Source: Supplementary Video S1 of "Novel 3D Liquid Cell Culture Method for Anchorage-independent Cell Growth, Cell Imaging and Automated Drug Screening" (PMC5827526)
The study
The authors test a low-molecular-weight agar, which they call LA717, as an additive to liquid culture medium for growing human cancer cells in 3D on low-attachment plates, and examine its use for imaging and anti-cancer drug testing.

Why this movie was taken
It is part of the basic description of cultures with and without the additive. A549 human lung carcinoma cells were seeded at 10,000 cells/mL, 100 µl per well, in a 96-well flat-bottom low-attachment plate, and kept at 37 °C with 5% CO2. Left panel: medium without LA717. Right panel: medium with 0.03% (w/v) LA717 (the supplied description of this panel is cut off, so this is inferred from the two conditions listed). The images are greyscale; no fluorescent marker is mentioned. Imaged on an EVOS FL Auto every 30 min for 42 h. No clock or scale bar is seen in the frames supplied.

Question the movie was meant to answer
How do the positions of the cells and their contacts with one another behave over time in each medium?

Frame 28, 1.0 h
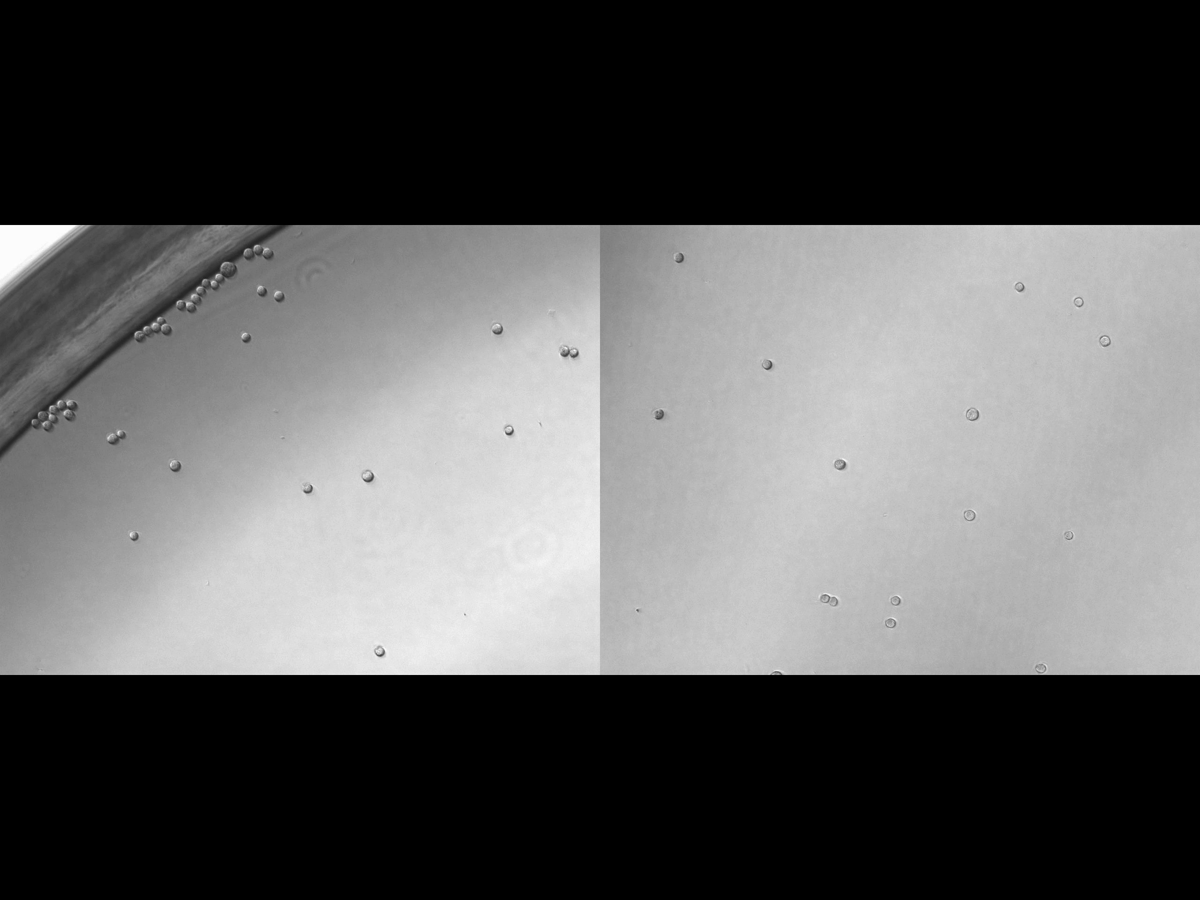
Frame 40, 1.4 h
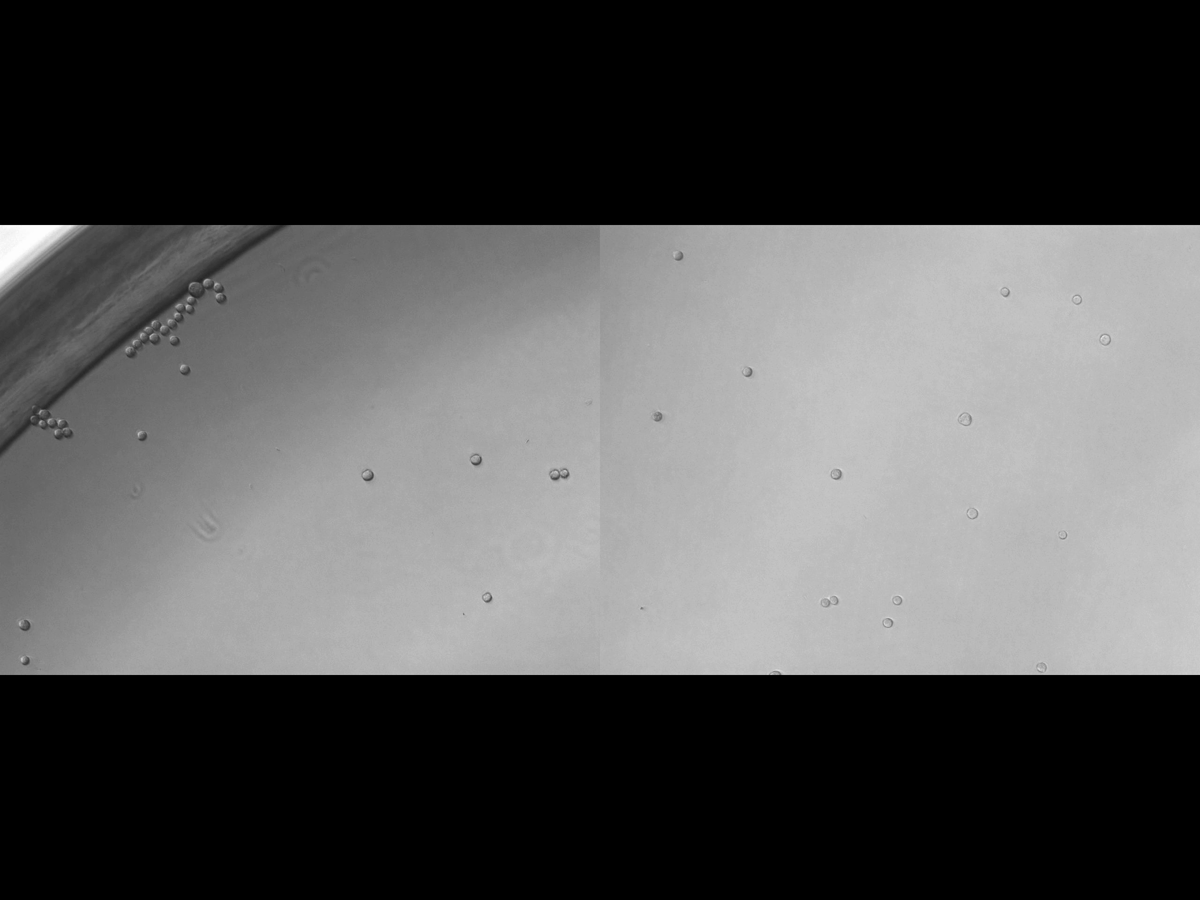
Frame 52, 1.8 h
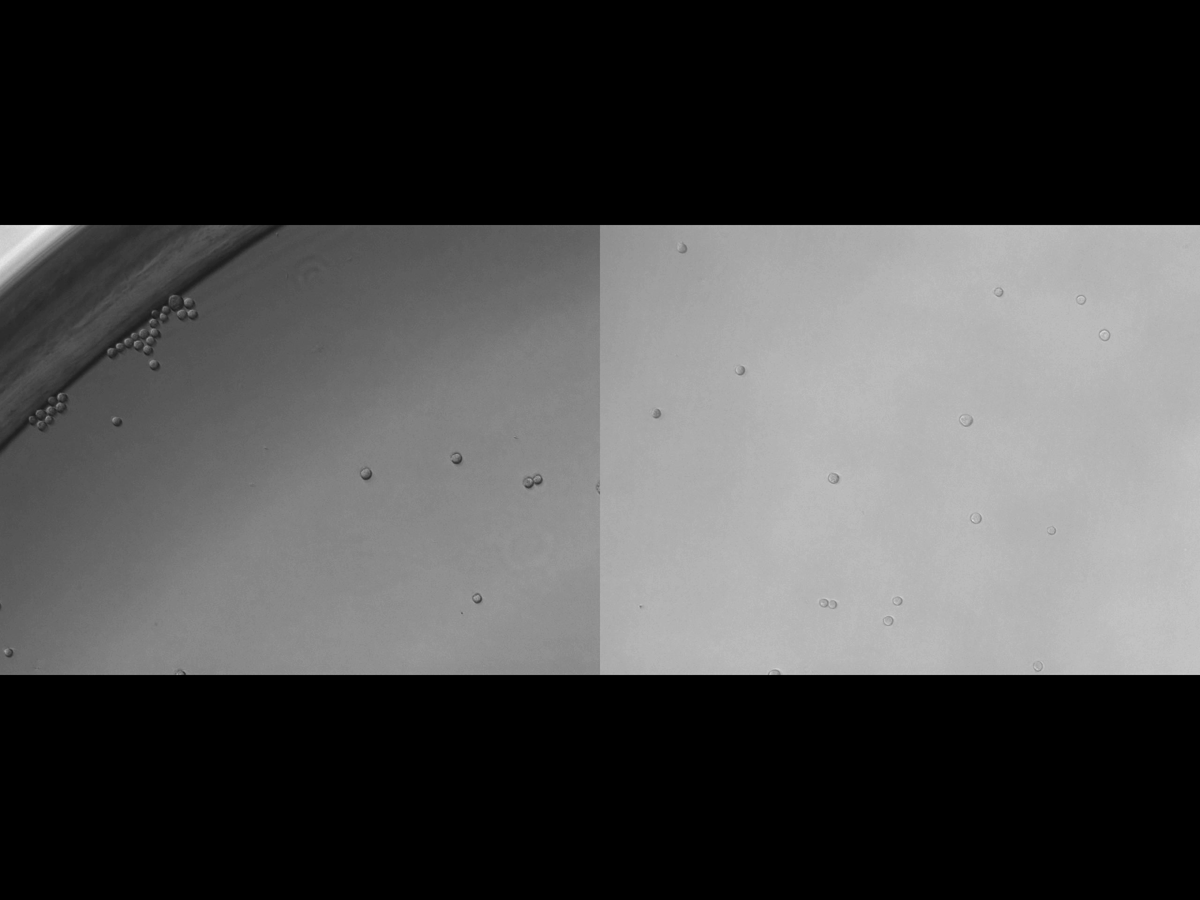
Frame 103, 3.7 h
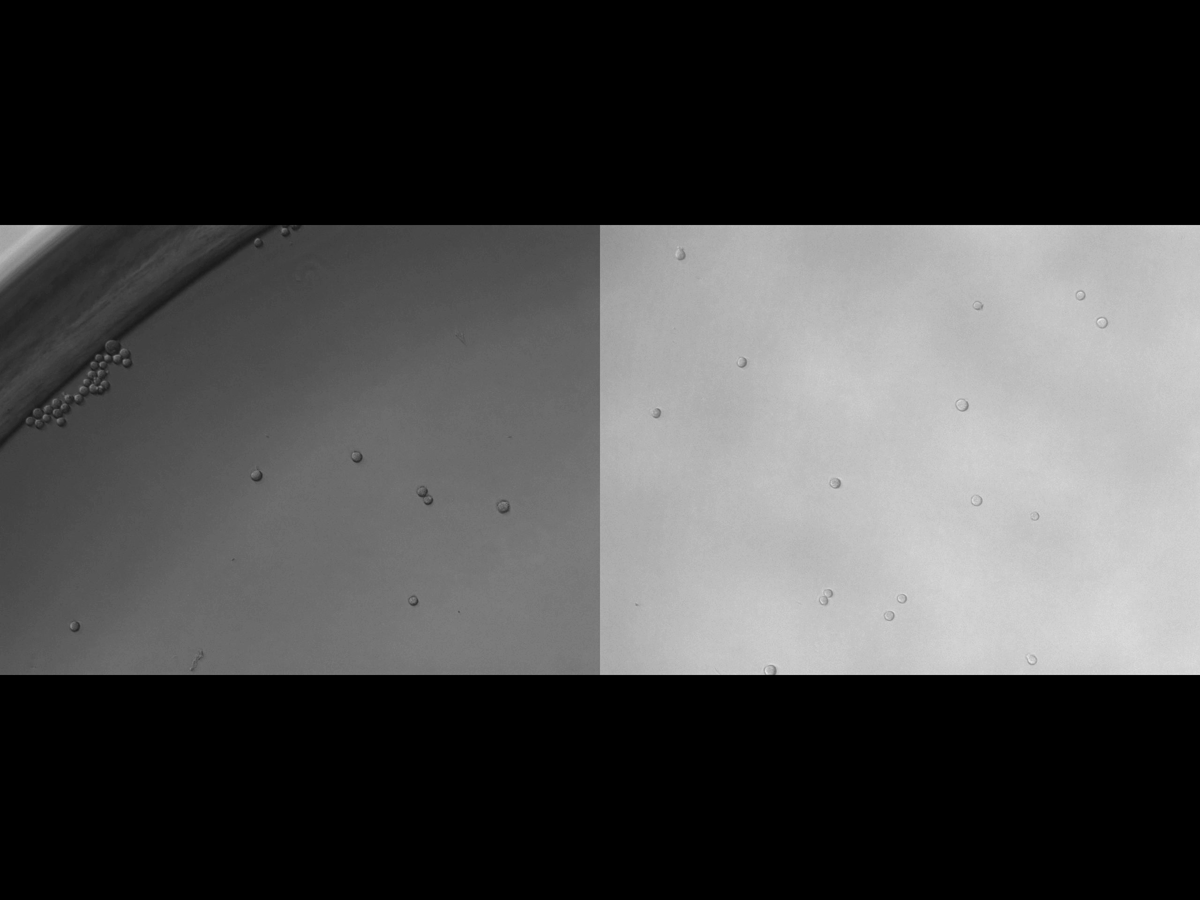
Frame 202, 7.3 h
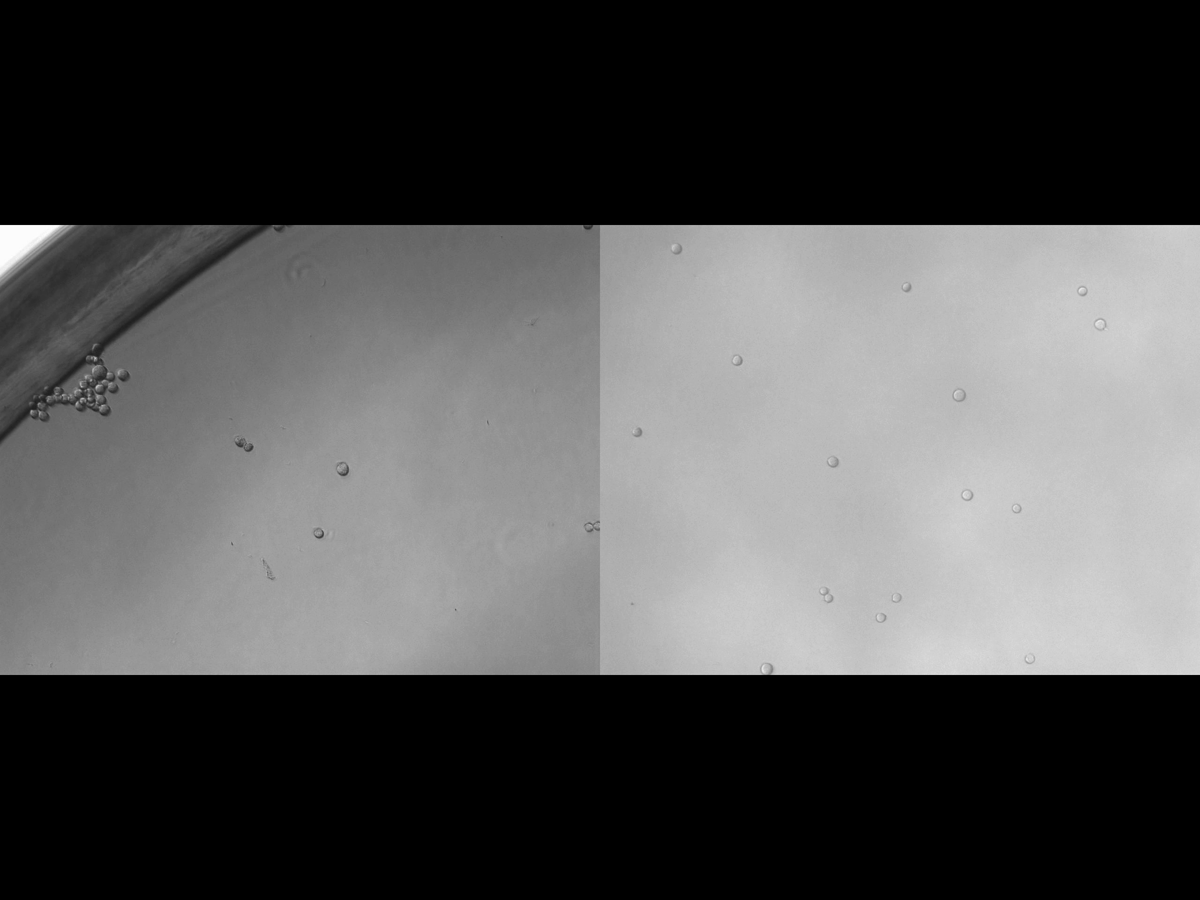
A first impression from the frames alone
Each LA717 family divides clearly at most once, then about 18 h pass without a clear division. Seen: ten of about fifteen A549 cells divide between about 0.5 and 24.0 h. No clear division follows up to 42 h, even in the family that divided by 1.0 h or those that divided between about 7.5 and 12 h, and five cells never divide. Established: growing attached A549 cells typically double in about a day, so several of these early families should have been due again. Inference: cells already committed to the cycle may finish one division and then arrest without anchorage or neighbours. This would matter for an additive meant to support anchorage-independent growth. Confidence is low to moderate, because overlapping daughters can hide a division and a lag after seeding could also contribute.

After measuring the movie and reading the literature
Floating lung cancer cells divide once, then slow
Of 15 floating A549 lung cancer cells filmed for about two days, 10 divided once in the first day or so and 0 of those 10 families clearly divided again, which shows a slow-down after the first division but not that the cells stopped for good.

In the LA717 panel 15 A549 cells hardly move, so family histories can be read directly. From the 94 distinct images I laid out every family and enlarged the late images of eleven of them. Ten of 15 divide between images 1 and 52: 0.5 to 23 h if the movie lasts 42 h, or to 26 h at the stated 30 min step; the two statements disagree. Five never divide. In 0 of 10 divided families is a second division clear, and 18-20 h pass at the end without one.

How good is the zero? First divisions usually stretch the outline 1.33-1.55 times; later jumps reach at most 1.25. But D's own division gave only 1.19, so some could be missed. K looks three-lobed late and its volume proxy rises 1.56-fold; B and D also rise. F and B stay visibly two-celled for most of the movie. One hidden division is plausible, a normal second round in all families is not: with a 24 h cycle 12-14 daughters should have divided again, and leaving K out changes little.

The slow-down part of the first reader's idea is thus supported. Arrest is not shown. The paper's cell counts (Fig. 2c, a check, read by eye) rise 1.9-fold in two days, near the movie's 1.67, then 2.6-fold by day 5, doubling in about 53 h; at that pace none or two second divisions are expected. Growth after day 2 excludes a lasting arrest of the population. LA717 is not implicated, as day-2 values match without it.

Several results go against a simple slow cycle. If the five silent cells never cycle, the rest need about 46 h, and seeing none becomes less likely (P 0.02-0.26 if daughters are independent). ATP and WST-8 rise 2.9- and 5.2-fold by day 2, faster than the counts. A constant rate rarely gives such early clustering (P about 0.0025). I infer that cells finish a cycle begun on plastic and then enter a longer one; a temporary pause remains possible. Cause was not tested: no nuclear label, no later images, no lineage control.

Single epithelial pancreatic cancer cells also mostly stop at one or two in low-attachment wells (PMC12911202), and A549 are known to slow when detached (PMC5546599). What is left as new is only this small family-level count in A549.

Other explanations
1. Temporary pause or G1 arrest after the first division, ending between day 2 and day 5 (about 25%). For: the clustering of all ten divisions before image 52; 0 of 10 families with a second one; detached A549 have lower cyclins A2, B1, D1 and higher p27 (PMC5546599). Against: a 46-53 h cycle gives the same zeros. Not separable here. 2. Lasting arrest of most cells (about 2%). Against: counts rise 2.6x from day 2 to 5 and day-7 spheroids average 63 um. A silent minority (5 of 15 here) remains possible. 3. Hidden second divisions explain the whole pattern (about 8%); at least one hidden, most likely K, about 35% and compatible with any of the others. For: K lobes, volume rises in K, B and D, D's weak first signal. Against: F and B visibly two-celled for most of the movie; volume falls or is flat in A, E, F, I and M (the proxy is weak). 4. Light or imaging stress (about 4%). Against: unimaged day-2 counts are similar; no unimaged lineage exists. 5. Specific effect of LA717 (about 1%). Against: Fig. 2a-c day-2 values are alike with and without it. 6. Splice or display artefact (below 1%).

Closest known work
Nearest: PMC12911202 (opened, passages), primary study: single pancreatic cancer cells in low-attachment microwells, every 15 min for 60 h. In five epithelial-type lines 81.8-97.9% do not divide, some reach two, and three or four cells is at most 0.3%. Same: single founders, no anchorage, near stop at two. Different: pancreas lines, many more silent cells (here 5 of 15), no LA717. PMC5546599 (opened, passages): parental A549 grow more slowly detached than attached, with lower cyclins A2, B1, D1 and higher p27; same line, bulk only. PMC3741384 (opened, passages), an original study mainly of GD25 mouse fibroblast-like cells: several cycles in suspension without finished cytokinesis, giving bi- and multilobed bodies; opposite in that cycling continues, and a caution that lobes are not separate cells. PMC9122823 (opened, passages): sustained G0/G1 arrest of E-cadherin-deficient breast cells in suspension. PMC5827526 (source): bulk growth. Left as new: only the family-level timing in A549, 10 of 15 once and 0 of 10 clearly twice.

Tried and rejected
Nearest-neighbour tracking failed for D, F, J, K, L and N and was replaced by fixed paths with image strips. Outline area and volume proxy were tried as growth measures: they rise in K, B, D, L and C, fall in A, F and I, and are biased by focus, compaction and the edge, so no growth claim is made. A division rate in the no-LA717 panel was dropped because cells leave the field. The I triplet as a second division was rejected: J arrives. My first version called the interpretation unsupported and the slow cycle 75% likely; the ATP, WST-8 and silent-founder checks lowered this.

